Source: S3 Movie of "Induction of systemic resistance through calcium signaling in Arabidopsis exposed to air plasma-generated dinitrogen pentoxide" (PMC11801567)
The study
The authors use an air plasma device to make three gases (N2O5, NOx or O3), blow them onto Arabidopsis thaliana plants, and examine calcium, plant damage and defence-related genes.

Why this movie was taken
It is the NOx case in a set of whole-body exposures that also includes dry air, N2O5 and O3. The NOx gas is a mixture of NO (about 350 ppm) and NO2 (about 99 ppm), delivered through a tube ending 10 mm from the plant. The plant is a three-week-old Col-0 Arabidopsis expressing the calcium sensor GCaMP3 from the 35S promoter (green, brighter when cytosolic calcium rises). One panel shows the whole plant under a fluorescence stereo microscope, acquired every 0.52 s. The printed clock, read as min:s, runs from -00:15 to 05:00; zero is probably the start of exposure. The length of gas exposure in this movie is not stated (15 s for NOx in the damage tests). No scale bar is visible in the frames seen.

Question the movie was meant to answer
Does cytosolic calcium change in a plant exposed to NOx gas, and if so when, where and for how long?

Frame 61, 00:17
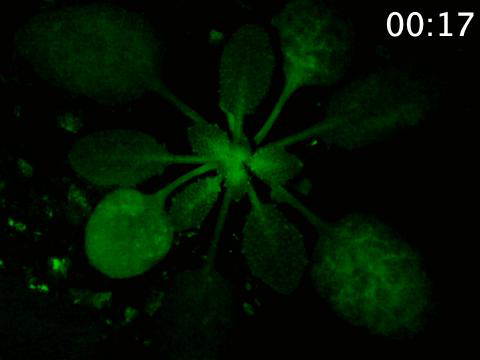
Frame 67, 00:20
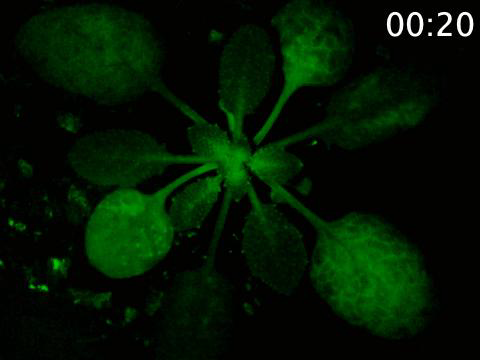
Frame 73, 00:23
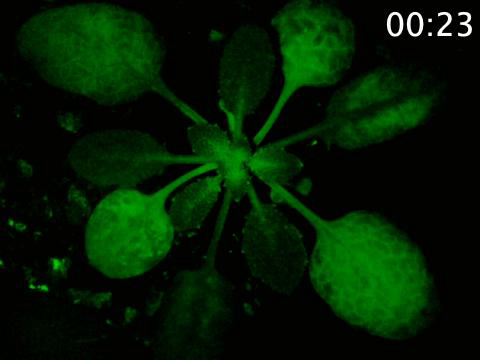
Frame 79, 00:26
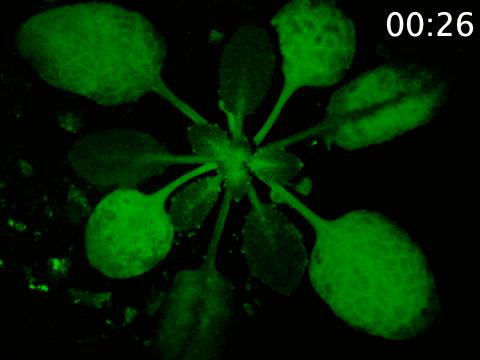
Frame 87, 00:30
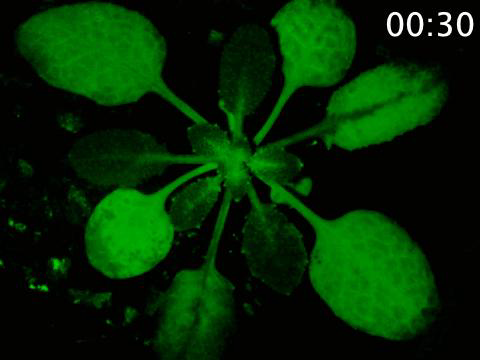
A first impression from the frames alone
Recruitment seems to follow leaf age, with leaves on opposite sides of the rosette starting together. Seen: the round early leaf and the rounded leaf lie on nearly opposite sides and start almost together. Two large leaves on opposite sides come next or alongside, then the banded leaf and the leaf recruited at 00:23, then the apex and young leaves. Established: early Arabidopsis leaves arise as near-opposite pairs, and stomata and air spaces mature with leaf age. Inference: a gas plume crossing the plant should recruit neighbouring leaves in spatial order, so an age-ranked order with opposite partners suggests that tissue maturity, stomatal access or competence sets the lag. The notes mention leaf age only as one option. Leaf number is inferred from shape and position, and age also covaries with distance from the centre.

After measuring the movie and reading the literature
Mature leaves signal first in nitrogen oxide gas
In one plant exposed to nitrogen oxide gas, calcium rose in all six large older leaves about 14 to 40 seconds before it rose in all six small young leaves, even where old and young leaves lay side by side, but opposite leaves were not specially paired, there was no fine age ranking, and the clear split did not repeat with two other gases.

What could not be tested comes first: no movie rotates the plant, moves the tube or repeats NOx, so the cause is open. The clear split also failed to repeat in the N2O5 and O3 movies (0 of 2).

In the one NOx plant the broad age split is real. Six of six large older leaves reached half-rise at 20-31 s and six of six young leaves at 44-60 s, with the apex between at 37 s. The gap survives relative, absolute and onset thresholds, and clipping, repeated frames and shared illumination dips do not explain it. Three of three measurable old/young neighbour pairs differ by 29-42 s, two of them at similar radius, while two of two same-class pairs differ by 2-3 s.

The finer claims fail. Opposite partners are no more synchronous than random pairs of older leaves (P=0.6), the lower-right leaf starts first, and among young leaves the order is if anything reversed.

Gas travel is an unlikely cause: in ozone, at the same stated flow, leaves half-rise within about 1.5 s of each other. Uneven dose through leaf height or overlap remains, because age covaries with radius and the tube is unseen. Under N2O5 likely cotyledons lead, but young leaves overlap the remaining true leaves and the trend depends on threshold. Dry air lacks a comparable wave.

My best reading is that an age-linked property delays young blades. Spread from the centre may add to it: the top young leaf fills base to tip at about 180 um/s, near the paper's ~200 um/s after local exposure, with similar filling in that movie. Against this, base-first timing also appears in five of six older leaves, and three of six young leaves show weak gradients. Stomata, air space, cuticle and competence cannot be separated.

The paper says N2O5 signals tended to begin in young leaves and NOx was similar; its Fig 3 shows the opposite split for NOx but plots averages. Stomatal entry of volatiles before leaf calcium and stronger defence in mature leaves are known. What is left is a measured old-before-young delay in one plant: a new case of a known kind. Rotating the plant under a fixed tube, replicates, closed-stomata mutants and severed petioles would decide.

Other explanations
1. Uneven dose from leaf height, overlap or jet shape: 25%. For: age covaries with radius (rho -0.73); height and tube position unseen; no repeat of the split in N2O5. Against: radius-matched old and young tissue splits by 25-40 s.
2. Gas front crossing the plant: 7%. For: O3 shows a left-first sweep on several leaves. Against: with the same stated flow, O3 leaf t50 spans about 1.5 s; NOx order interleaves around the rosette.
3. Spread from older leaves through the apex as sole cause of young-leaf timing: 15%. For: apex 37 s precedes all young blades; top leaf fills from its base. Against: weak or noisy gradients in other young leaves.
4. Brightness, threshold or display artefact: 5%. Against: order holds for absolute and relative thresholds; baseline vs t50 rho 0.47, p=0.13.
5. Opposite-pair coupling: unsupported, permutation P=0.6.
These overlap, so figures do not sum to 100%.

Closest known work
Nearest opened: PMC10582025 (passages): airborne green leaf volatiles raise calcium in GCaMP3 Arabidopsis, guard cells first, then mesophyll, entry through stomata. Same: gas-evoked leaf calcium, wide-field imaging. Differs: other gas; passages read report no leaf-age order.
PMC11317444 (passages): mature Arabidopsis leaves have stronger salicylic acid responses than young ones. Differs: slow hormone and gene readout, not calcium within seconds.
PMC11801567 (source): same movie; NOx leaf order not analysed.
Listings only, not opened: PMC11523041 (leaf number and stomatal density), PMC8154098 (ozone damage beyond uptake); PMC13591405, PMC11211547 (age-dependent flooding resilience); PMC9231731 (N2O5 immunity); PMC9506352 (calcium and plasma-activated water).
Left as new: a measured old-before-young calcium latency under NO/NO2 in one plant. My searches found no paper reporting it.

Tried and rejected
Opposite-pair synchrony (P=0.6). Graded age ranking, which reverses among young leaves. Planar front and point source (R2 0.05; best rho 0.25); the plane test is weak, since it also gave R2 0.04 for O3 where a left-first sweep is visible, so the neighbour comparison carries the argument. Base-first filling as a mark of young leaves: also in 5 of 6 older leaves. Weaker response in all young leaves: absolute rises overlap (lower-right older leaf about 65 grey levels, young leaves about 46-91). Slopes in the lower and left young leaves (11-13 px/s) are noisy and not used as speeds. One petiole region (round leaf, 48 s) was probably misplaced and is not used. Three intended neighbour pairs across the classes (two involving the lower leaf, others far apart) gave no data within 40 px. Leaf numbers come from shape and angles (steps about 138 degrees, by hand), plausible but not proof.

